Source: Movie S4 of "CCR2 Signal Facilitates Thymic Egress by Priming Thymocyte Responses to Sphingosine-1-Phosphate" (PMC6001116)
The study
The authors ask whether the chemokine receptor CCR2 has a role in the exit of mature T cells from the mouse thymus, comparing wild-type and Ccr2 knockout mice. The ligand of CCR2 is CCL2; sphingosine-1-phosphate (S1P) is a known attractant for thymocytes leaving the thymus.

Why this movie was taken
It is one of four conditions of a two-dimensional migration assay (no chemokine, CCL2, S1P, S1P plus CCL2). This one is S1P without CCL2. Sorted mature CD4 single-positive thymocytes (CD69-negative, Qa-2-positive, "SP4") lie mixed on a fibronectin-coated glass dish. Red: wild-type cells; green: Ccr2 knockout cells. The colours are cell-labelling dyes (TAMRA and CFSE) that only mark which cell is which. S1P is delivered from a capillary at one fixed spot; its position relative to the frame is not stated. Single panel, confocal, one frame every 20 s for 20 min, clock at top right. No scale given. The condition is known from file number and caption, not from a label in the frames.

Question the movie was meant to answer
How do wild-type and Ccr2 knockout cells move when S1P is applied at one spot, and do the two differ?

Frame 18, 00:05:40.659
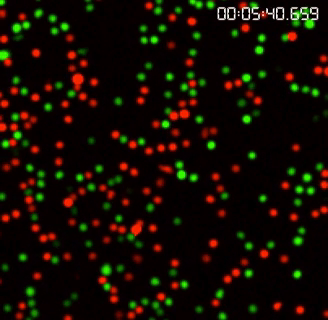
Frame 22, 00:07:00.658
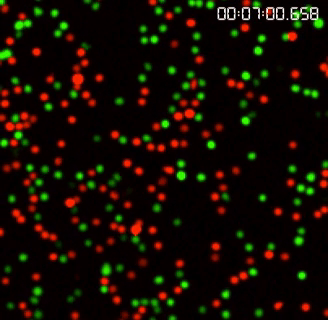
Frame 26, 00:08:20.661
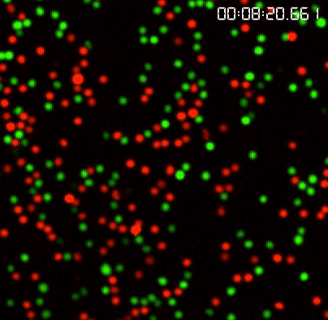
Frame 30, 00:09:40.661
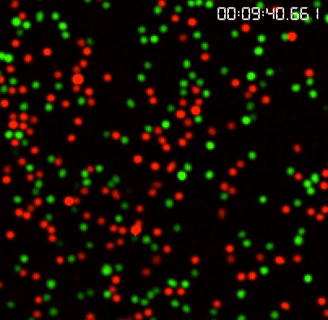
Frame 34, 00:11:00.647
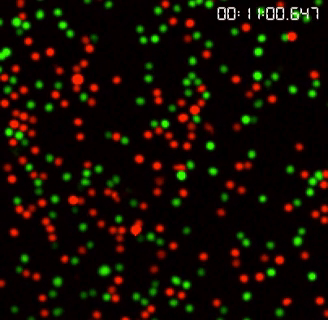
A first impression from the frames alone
A travelling wild-type cell stops in open space and stays put for 12 min while others sail past. This round cell advances about one diameter between frames 21 and 25, stops near frame 26 with no neighbour touching it, and then stays within a small fraction of a diameter to the end. Other wild-type cells later pass close by on both sides (about frames 30-45 and 40-61), so it is not simply in still fluid. The notes described release and crowding. This is the reverse switch, from mobile to held, without an obstacle. It suggests that a cell can engage the substrate on its own, probably through integrins on fibronectin, or stop responding. If such switching is common, the genotype gap could lie in arrest and release rates rather than in two fixed populations.

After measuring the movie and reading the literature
A drifting thymocyte stops in open space
One round wild-type T cell that had been drifting with its neighbours stopped in open space and stayed there for the last 12 minutes, wobbling by about a tenth of its width while others passed; sticking to the coated glass is the simplest reading, but adhesion was not imaged.

What holds this cell is untested: the movies contain no adhesion image, no integrin block, no uncoated dish and no flow tracer. The stop itself is real. The wild-type cell moves 34 px rightward over 25 frames, with one slow spell, then stays within a position SD of 0.4 by 0.7 px to the end. A cell is about 8 px wide. It is one unbroken track of steady brightness. A sensitive search found no dyed cell within 18 px when it stopped or within 11.6 px afterwards. Five of seven tracked neighbours within 30 px kept moving normally; one was slow and one held.

Its displacement stops growing with time, yet it wobbles more than the firmest held cells, as on a short tether. It stays round and does not dim. Attachment to the coated glass is the simplest inference. A hidden body is argued against at two oblique contact positions but not directly downstream.

The event is neither unique nor typical. In this movie 10 stops of at least 20 frames occur among 213 tracks not held throughout, where a matched drift-and-diffusion null gives none. Only 3 of 10 began without a cell within 11 px, so most stops are near neighbours. Across four movies 12 of 43 began contact-free. They occur without S1P too, so they are not a response specific to it.

The reader's "mobile" need not mean crawling. Moving cells are round and their steps apart from drift are uncorrelated. At an inferred scale of 1 um/px, the jitter resembles free cells near a wall. Against a purely passive view, the two genotypes share frame-to-frame motion only weakly in this movie, though strongly in the CCL2 movie.

The genotype proposal is not supported. Arrest ratio is 1.4 (0.5-4.5) and release ratio 0.8 (0.24-2.4), too wide to exclude a twofold change. Knockout cells are held more in the two S1P movies, but not in the other two, where the order is reversed or equal, and dye is confounded with genotype within each movie.

The paper's text and Figure 4 give whole-track speeds and displacements, without arrest or adhesion. Intermittent attachment of naive T cells, with adhesion imaged, is published on ICAM-1 (PMC10562802), and contact-free pauses in channels (PMC5747518). What is left is an example on another surface and a caution: speeds here mix held and moving cells.

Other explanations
1. Hidden undyed or out-of-focus obstacle (about 14%): nothing seen at gain 8. Dyed cells later passed within 3.3-5.6 px of touching positions at -60 and -30 degrees (frame 52), arguing against a body there then; directly downstream traffic came no closer than 9.5 px, so that spot is untested. A blocker alone should not suppress sideways wobble for 12 min. 
2. Crawling cell that paused or stopped responding (about 14%): not excludable without adhesion imaging; round outline and uncorrelated steps weigh against crawling. 
3. Tracking swap (<1%): one continuous track. 
4. Frozen frames or stage drift: none; frame differences steady at 4.5-5.1, neighbours move. 
5. Stagnant fluid patch (about 1%): 5 of 7 neighbours within 30 px move at normal speed, but one red cell nearby is held and one green is slow. 
6. Chance stillness of a drifting, diffusing cell: 0 stops of 20 or 30 frames in 10 matched null runs. 
7. Genotype gap set by arrest and release rates: not supported. Arrests 13 in 4,678 mobile frames (wild type) and 6 in 3,006 (knockout), ratio 1.4, CI 0.5-4.5; releases 6 in 2,054 and 11 in 3,034 held frames, ratio 0.8, CI 0.24-2.4. A twofold difference is not excluded.

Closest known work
Nearest: PMC10562802 (opened, keyword passages). Human naive T cells on ICAM-1 with CCL21 alternate between adherent and non-adherent states, shown by interference reflection; unresponsive cells show Brownian diffusion; drift carries off weakly adherent cells; S1P-rich serum gives no significant displacement. Same: round T cells attaching on and off, and the drift caveat. Differs: ICAM-1, human peripheral cells, adhesion measured. 
PMC5747518 (opened, keyword passages): spontaneous pauses without cell contact, tied to Orai1 calcium signals. Differs: crawling human T cells in microchannels. 
PMC3656870 (abstract opening only): monocyte arrest by alpha4beta1 membrane tethers; a lead for the wobble. 
PMC3045795 (abstract opening only): thymocyte adhesion to thymic epithelium and VLA-5/fibronectin. 
Left as new: only the example, a mature mouse thymocyte on fibronectin, without adhesion imaged.

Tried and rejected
Identity swap: rejected. Settling to another focal plane: no support, brightness 225.4 before and 225.1 after. Sticky spot used earlier: untested, no cell came within 7 px before frame 24. Smooth flow field: the fit explains only 2-3% of velocity variance here. Twelve-frame stops: dropped from the repeat claim, because pure diffusion gives them (214 in 2,000 tracks; null means 5.8 and 5.0 in S2). A first contact-free count was too generous: the stop at (316,214) touched a green cell, so I recounted with a sensitive search. A check returned no output and is not used; a check used only 10 null runs. The stop threshold was chosen by me; other settings gave similar counts.

